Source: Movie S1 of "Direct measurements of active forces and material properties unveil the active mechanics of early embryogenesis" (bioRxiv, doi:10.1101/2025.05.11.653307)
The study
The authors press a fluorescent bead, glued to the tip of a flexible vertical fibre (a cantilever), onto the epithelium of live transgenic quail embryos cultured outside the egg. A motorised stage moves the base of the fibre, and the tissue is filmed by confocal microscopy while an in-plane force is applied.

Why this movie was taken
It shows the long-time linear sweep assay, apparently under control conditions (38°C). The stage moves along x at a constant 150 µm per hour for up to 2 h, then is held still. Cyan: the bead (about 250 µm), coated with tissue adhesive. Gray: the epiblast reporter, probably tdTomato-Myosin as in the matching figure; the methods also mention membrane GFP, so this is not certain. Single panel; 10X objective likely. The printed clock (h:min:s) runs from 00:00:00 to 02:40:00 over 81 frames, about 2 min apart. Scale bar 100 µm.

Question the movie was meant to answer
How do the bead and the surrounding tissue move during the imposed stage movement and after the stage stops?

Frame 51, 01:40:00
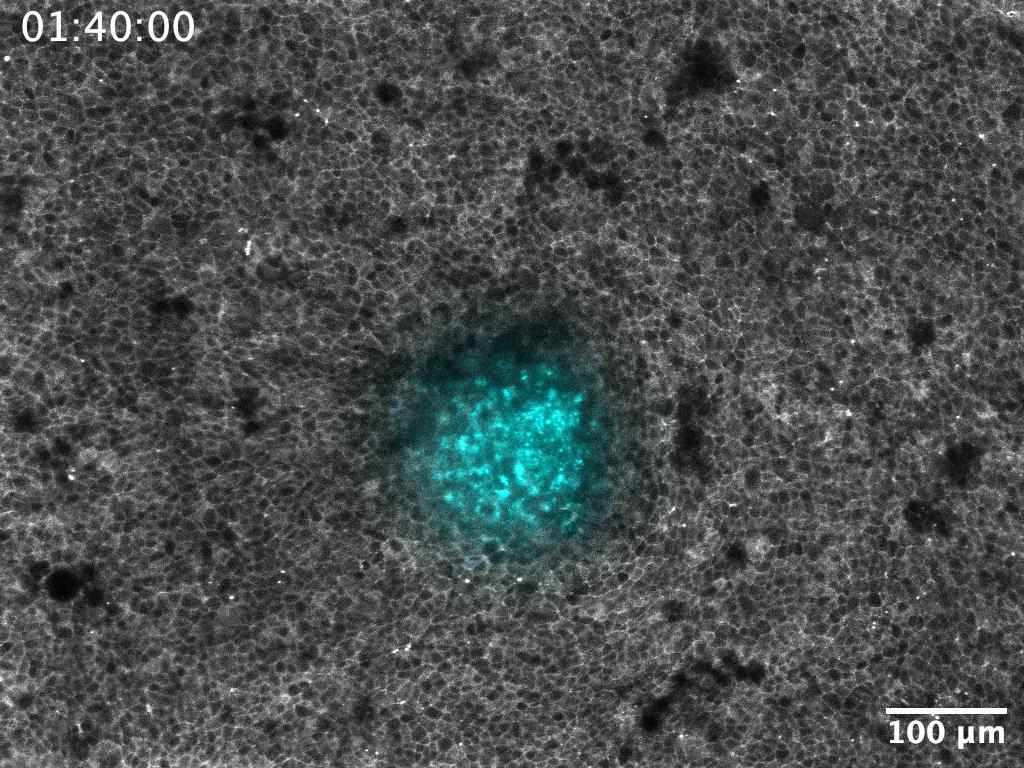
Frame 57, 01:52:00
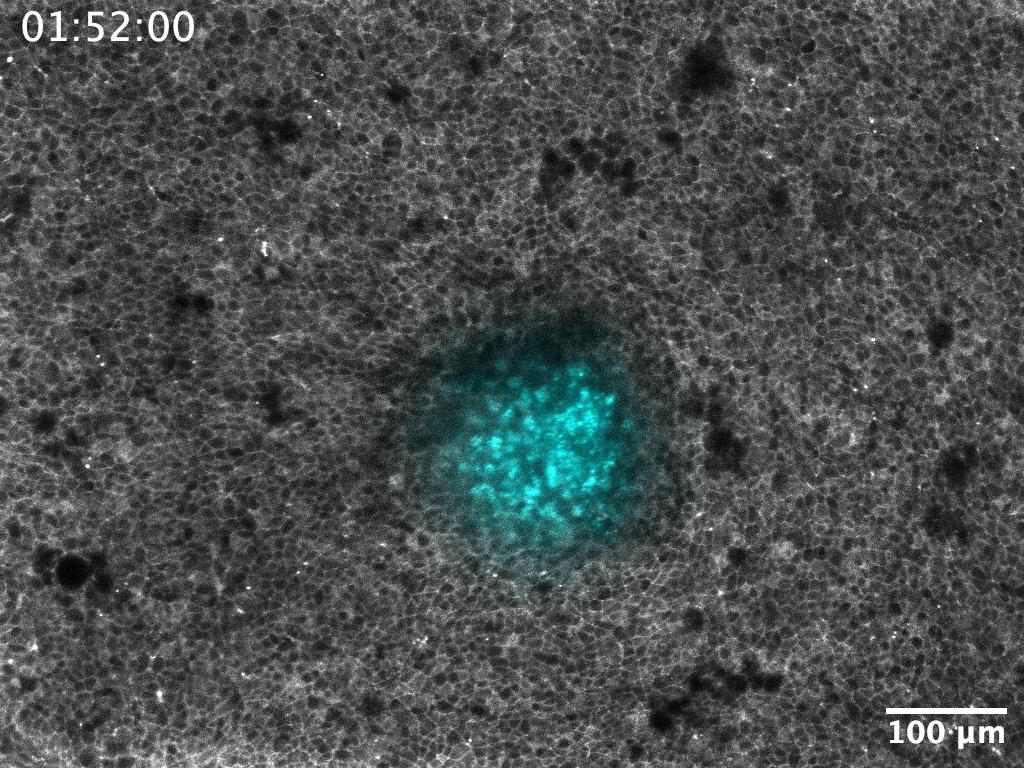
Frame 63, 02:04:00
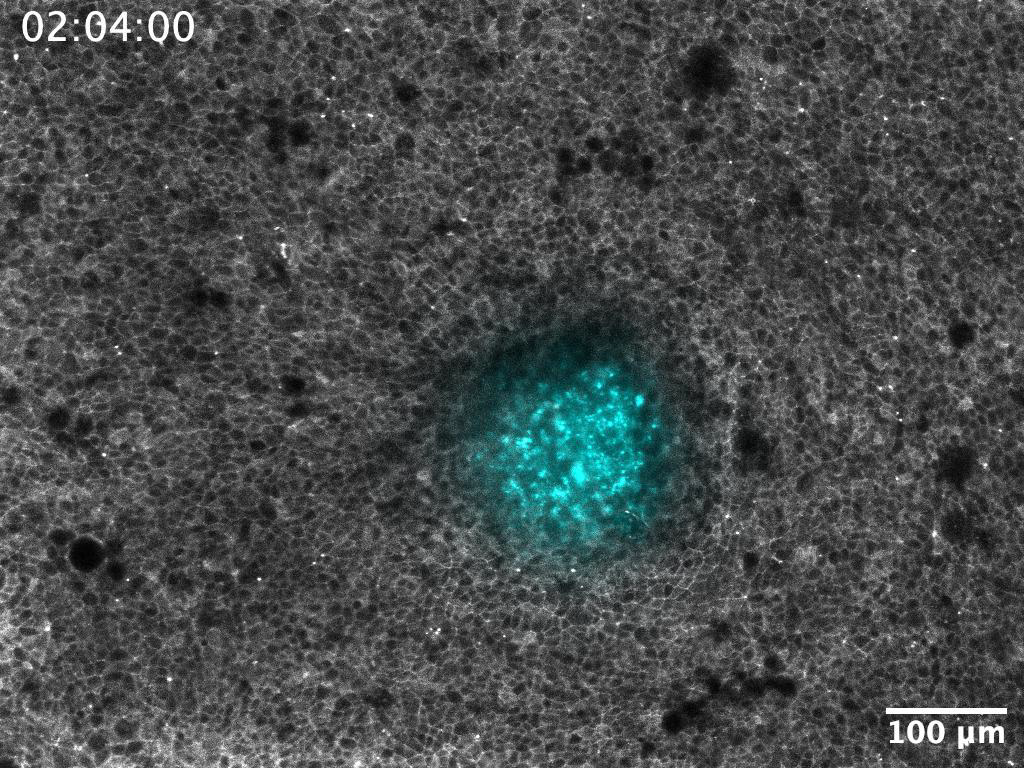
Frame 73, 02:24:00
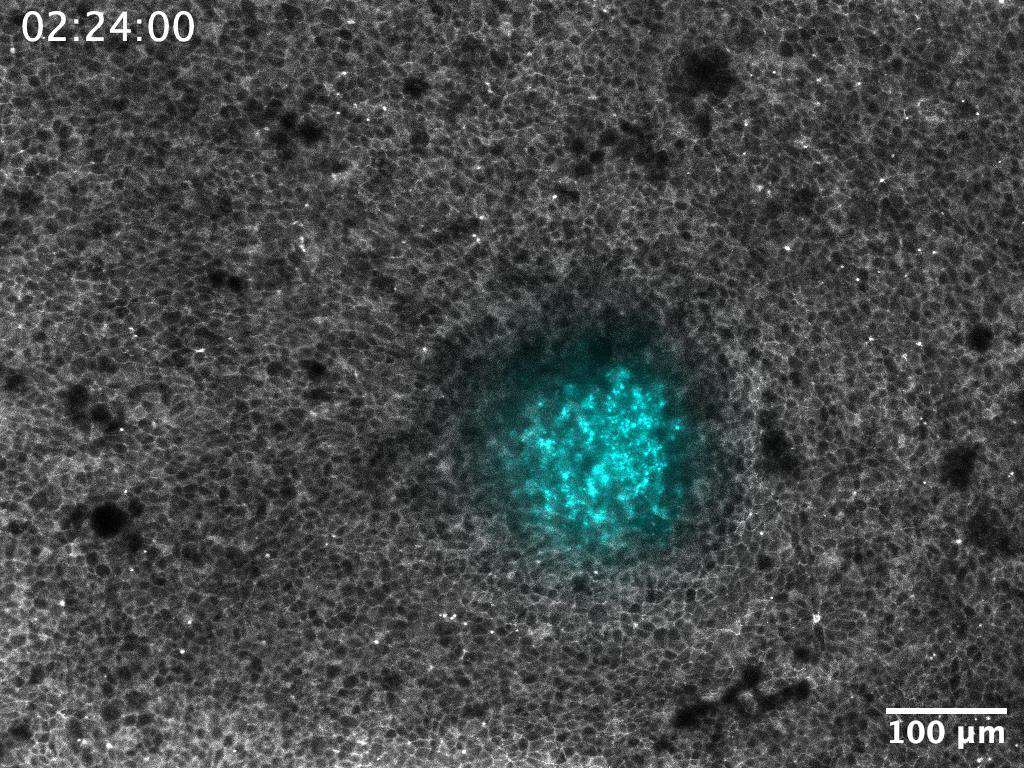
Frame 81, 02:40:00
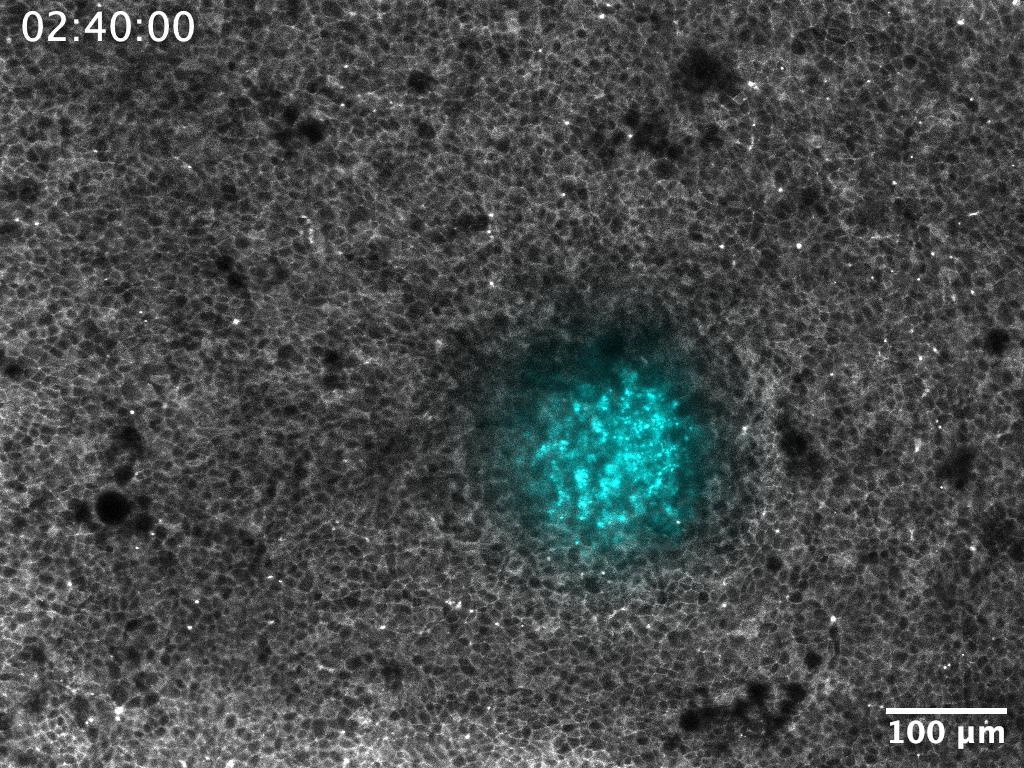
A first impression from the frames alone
The strain rate ahead vanishes after the stop although the fibre should still be well bent. Seen: during loading the bead outruns tissue 250-350 µm ahead (for example 24 against 17 µm in 12 min), but in the last 16 min both move about 11-12 µm, and the bead-to-dark-body spacing stays near 145 µm. On the nominal path the fibre keeps about two thirds of its peak bend. Inference: if the remaining pull drove viscous flow, a weaker but similar gradient should persist. Near-uniform motion suggests that much of the late 'creep' is translation of the whole region by intrinsic flow, that elastic re-expansion cancels the viscous shortening, or that force spreads farther with time. Each changes what the holding phase measures.

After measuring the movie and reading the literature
Tissue ahead stops compressing while fibre stays bent
In one quail embryo, when the stage stops, the sheet in front of the bead stops being squeezed within minutes although the fibre is still more than half bent; the source paper's own force plot already shows this, and its model of a viscous sheet with elastic memory explains most of it.

What is missing comes first: no bead-free sheet, no fibre withdrawal, no independent fibre zero. The cause is therefore inferred, and the main measurement is one stop in one embryo.

A bead on a bent fibre is dragged through the quail epiblast for two hours, then the fibre base is held. The first reader noticed that the sheet ahead stops being compressed although the fibre should still pull. That is correct here. The bead-to-tissue gap is 43±4 µm/h over the last 20 min of the sweep, then 3.5±3.3, then -3.5±4.4. The change takes about two frames, survives longer lags, and a synthetic 10 µm/h compression is recovered. Nominal deflection falls only from 90 to 52 µm.

Parts of the reading fail. The constant dark-body spacing is no evidence, being flat since 70 min. Motion is not uniform: the bead outruns its flanks by 25 µm/h at 122-142 min and 11-15 late, and tissue behind is still stretched at first. The axis ahead is special because a background stretch of about 4 %/h, present before the stop, cancels the remaining compression. A fit separating the two leaves about 40-50%, then about 30%, of the bead-driven amplitude.

Force and flow also need not scale together. In a viscoelastic sheet, falling force returns stored strain against viscous shortening. This is the reader's elastic option. Intrinsic flow alone fits poorly, because distant tissue slows at once with the stage.

The source paper already contains this. Fig. 1g shows the expected signature and Fig. 2e, apparently from this embryo, plots flow-derived force falling to about zero while the fibre stays bent about 60 µm. Appendix B derives the relation and allows prestress. Against a single relaxation time: my estimates run from 17 to 62 min by probe, all pure Maxwell fits undershoot late deflection, and so does the paper's. A slower mode or an offset probably contributes; one embryo cannot separate them.

Repeats are weak. In Movie S3 relative flow falls after the stop in 2 of 3 embryos whose bead slows, with the HU panel flat, and vanishing ahead is seen in 0 of 1 where raw tracking can test it.

A reversal of area change after the stop would suit area elasticity, but its counterpart before the stop is weak and focus was not tested. Overall: real in this embryo, plotted in the source paper, and mostly expected from its model.

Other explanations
1. Whole region carried by intrinsic flow alone: about 10% as main cause. For: background stretch and growing rotation. Against: far-ahead tissue slows from 102 to 68 and tissue above from 72 to 48 µm/h within 10 min of the stop; flank shear remains. No bead-free control.
2. Parallel elastic element, slow mode or apparent yield stress: about 30% as a contributor. For: universal late undershoot; a spring lowers rmse from 4.1 to 3.2 µm (quadratic-background probe). Against: an offset reaches 2.6 µm in that probe; deflection still falls at 160 min; flank flow is not zero.
3. Prestress or wrong fibre zero: about 25% as a contributor. Fitted offset 3-13 µm, too small to remove 52 µm. The paper allowed prestress in 2 of 7 controls.
4. Force spreading with time: about 5%; the far field slows.
5. PIV or drift artefact: under 3%; synthetic test and longer lags pass.
6. Stage off its nominal path: about 3%; Fig. 2d plots it stopped at 300 µm.

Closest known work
Nearest: the source preprint (opened): same movie, same mismatch plotted, same model. Left as new: only the local split into axial, flank and background parts, and the tentative area-change reversal.
PMC9812792 (opened in part): zebrafish mesoderm, elastic element in parallel below yield; like rival 2, other tissue, relaxation 2-25 s.
PMC7487363 (opened in part): Zener response in HH10 quail ECM-rich tissue, 1.3 s.
PMC3011006 (opened in part): Xenopus tissue fits linear power-law creep.
PMC10259510 (opened in part): cantilever force microscopy in chick embryos; no such flow comparison in the passages read.
PMC11424473 (opened in part): epiblast as viscous fluid with prescribed divergence; no imposed bead.

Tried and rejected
Bead-to-dark-body spacing as evidence: rejected, flat from 70 min, before the stop. Median Maxwell Lambda as full explanation: rejected. Parallel spring: not separable from an offset or slow mode. 21°C as contrast: no stop visible. Force in S3: stage path unknown. Eight literature searches, mostly off target.

